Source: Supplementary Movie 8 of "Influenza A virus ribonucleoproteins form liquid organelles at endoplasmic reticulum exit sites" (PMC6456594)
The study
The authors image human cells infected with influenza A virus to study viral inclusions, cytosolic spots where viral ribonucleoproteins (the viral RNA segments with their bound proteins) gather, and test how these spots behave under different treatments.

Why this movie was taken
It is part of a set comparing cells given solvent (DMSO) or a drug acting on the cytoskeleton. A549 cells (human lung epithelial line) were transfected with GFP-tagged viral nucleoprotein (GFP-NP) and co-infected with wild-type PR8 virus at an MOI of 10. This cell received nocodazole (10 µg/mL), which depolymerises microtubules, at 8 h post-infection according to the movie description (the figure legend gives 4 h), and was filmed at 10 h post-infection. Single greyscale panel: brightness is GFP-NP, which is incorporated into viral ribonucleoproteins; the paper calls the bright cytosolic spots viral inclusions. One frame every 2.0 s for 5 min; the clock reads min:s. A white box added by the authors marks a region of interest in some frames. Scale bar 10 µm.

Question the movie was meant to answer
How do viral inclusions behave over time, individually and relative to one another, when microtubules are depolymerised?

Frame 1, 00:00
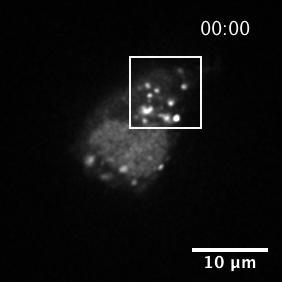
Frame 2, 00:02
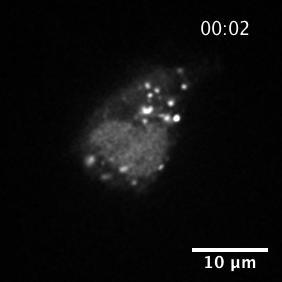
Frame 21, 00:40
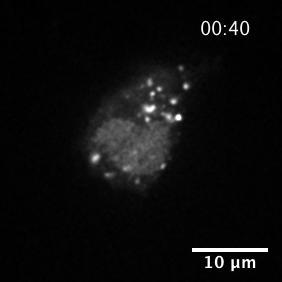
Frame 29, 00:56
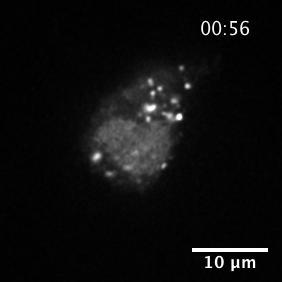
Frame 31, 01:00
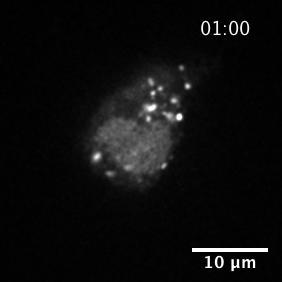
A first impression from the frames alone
The shared drift is not uniform: the cell body seems to shorten or advance toward its tapered end, carrying the inclusions with it. Seen, as rough estimates from the close-ups: over five minutes the large inclusion behind the nucleus shifts about 2.3 µm along the cell axis, most cluster members about 1.4-1.8 µm, and the outermost inclusion hardly at all in that direction. The faint tapered extension also appears to stay in place. Stage drift would move everything equally. Established: microtubule loss releases GEF-H1 and raises RhoA-driven contractility. Inference: actomyosin contraction or cell-body translocation moves inclusions passively, so part of the residual movement under nocodazole may report cell mechanics, not transport of inclusions. The notes left this open as 'whole-cell or stage drift'. Alternatives are tilt or ordinary migration.

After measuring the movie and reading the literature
Cell body slides forward, carrying its viral inclusions
In this one flu-infected cell without microtubules, the nucleus and cell body crept about 1.6 µm in five minutes toward a thin extension that stayed roughly in place, and most of the movement of most viral spots was this ride rather than their own motion.

The limits come first. This is one cell, without bead, z-stack, membrane marker or myosin inhibitor, so the cause of the movement cannot be tested. The one other nocodazole cell I opened, Movie 5, did not do it: its nucleus moved 0.17 µm, while DMSO nuclei in Movies 7 and 4 shifted 0.4-0.7 µm.

In this cell the body moves. Over five minutes four of four nuclear patches slid 1.6 µm together toward the tapered end, the rear edge followed by 1.4-1.8 µm, and the front of the body advanced comparably. The faint extension ahead stayed within a few pixels, although it remodelled and its match weakened to 0.41. The same measurement recovered an imposed 12-pixel shift, even through strong compression. Stage drift alone is therefore unlikely. The extension's sharp outer edge sits on a compression boundary and is not evidence.

Most inclusions ride along. Rear ones travelled 1.9-2.0 µm and the front cluster 1.1-1.5 µm. Subtracting nuclear motion removes 95% of squared displacement for 12 of 14 inclusions, or about 80% when the two left out, one independent and one badly tracked, are included. The first reader's gradient is real, but the bright outermost inclusion moves 1.6 µm like the rest; only its fainter neighbour goes its own way. Shortening is weak: rear-to-front spacing falls 4-7%, front spacings are mixed, the strain interval touches zero, and focus changes could contribute. Negative divergence also appears in a DMSO cell.

Translocation toward a roughly fixed extension is the best description. That RhoA-driven contraction powers it is inference, borrowed from work in other cells; ordinary migration fits at least as well.

What this changes is measurement. At 50 seconds, the nocodazole-to-DMSO ratio of median MSD is 0.87 (0.51-1.75) in the lab frame and 0.23 (0.13-0.39) relative to the nucleus. At 100 seconds the lab ratio is above one but its interval is wide, so I withdraw any claim that the ranking reverses. The PA-GFP pair shows little effect of correction. Where correction matters, it strengthens the authors' reading that nocodazole quiets inclusions.

The source passages I read describe neither cell motion nor tracking, and Fig. 2g crops to the cluster; peer review and supplementary PDFs had nothing on it. Correcting particle tracks for cell movement is long known. A later inclusion study used displacement from start, with no correction described in the passages read. What is new is one measured example.

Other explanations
1. Stage or sample drift alone (0.06). For: one shared smooth direction; no fiducial. Against: extension stays while the nucleus moves about 11 px; inclusion displacements spread 1.1-2.0 µm.
2. Tilt, rolling or focus change (0.1 as sole cause; 0.4 as contributor to the apparent shortening). For: c1 and c3 dim (158 to 61, 180 to 86), rearA brightens (144 to 260), new right-rim spots appear. Against: nucleus moves as one block, both body edges advance, c5, outer and c1 keep their width. By geometry (inference), 5% shortening from flat needs about 18° and 3-4 µm of height over 12 µm.
3. Ordinary migration unrelated to drug (0.6 within the leading explanation). For: 0 of 1 other nocodazole cell repeats, DMSO nuclei shift 0.4-0.7 µm.
4. Active transport of inclusions as the main cause (under 0.05). Against: 95% removed for 12 inclusions. For: 1 of 14, outer2, moves independently.
5. Tracking or compression artefact (0.03). Against: controls through JPEG; 0.6% of blocks frozen.

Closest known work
Nearest in principle: PMC535927 (opened), particle tracks corrected for cell translation, rotation and local deformation. Same principle, nuclear particles. 
Nearest in system: PMC10695400 (opened), influenza inclusions with nocodazole 8-10 hpi, TrackMate, MSD=(x(t)-x(0))²+(y(t)-y(0))², no cell-motion correction described in the passages read.
What is left as new: one measured example of how much inclusion displacement under nocodazole is the cell's own.
Others opened: PMC10154025 (nocodazole 'largely blocks' inclusion movement; MSD), PMC10607852 (imaging challenges; cell motion not in passages found), PMC6946661 (nocodazole lowers Rab11A speed and displacement in A549), PMC7399486 (nocodazole releases GEF-H1, activates RhoA, rounds cells; different cells), PMC3120830 (vRNPs along microtubules).

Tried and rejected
Uniform stage drift. The tip edge at x 222 as proof of anchoring (compression boundary; replaced by texture and block counts). 'Correction reverses the drug ranking': kept in my first draft, withdrawn after bootstrap, because the lab-frame 100-s ratio spans 1 and at 10 and 50 s the medians are already lower under nocodazole. Affine strain as nocodazole-specific: M8 divergence -8.8% (-15.7 to -3.1), M7 DMSO -15.6% (-37.9 to -5.5), M5 nocodazole -3.5% (-9.9 to 1.0). Low-level outlines in a check (included boxed frame 150; redone). A check script failed on formatting. 'bottom' loses its spot (peak 48 to 12). Outline areas of M6 and M9 not used.

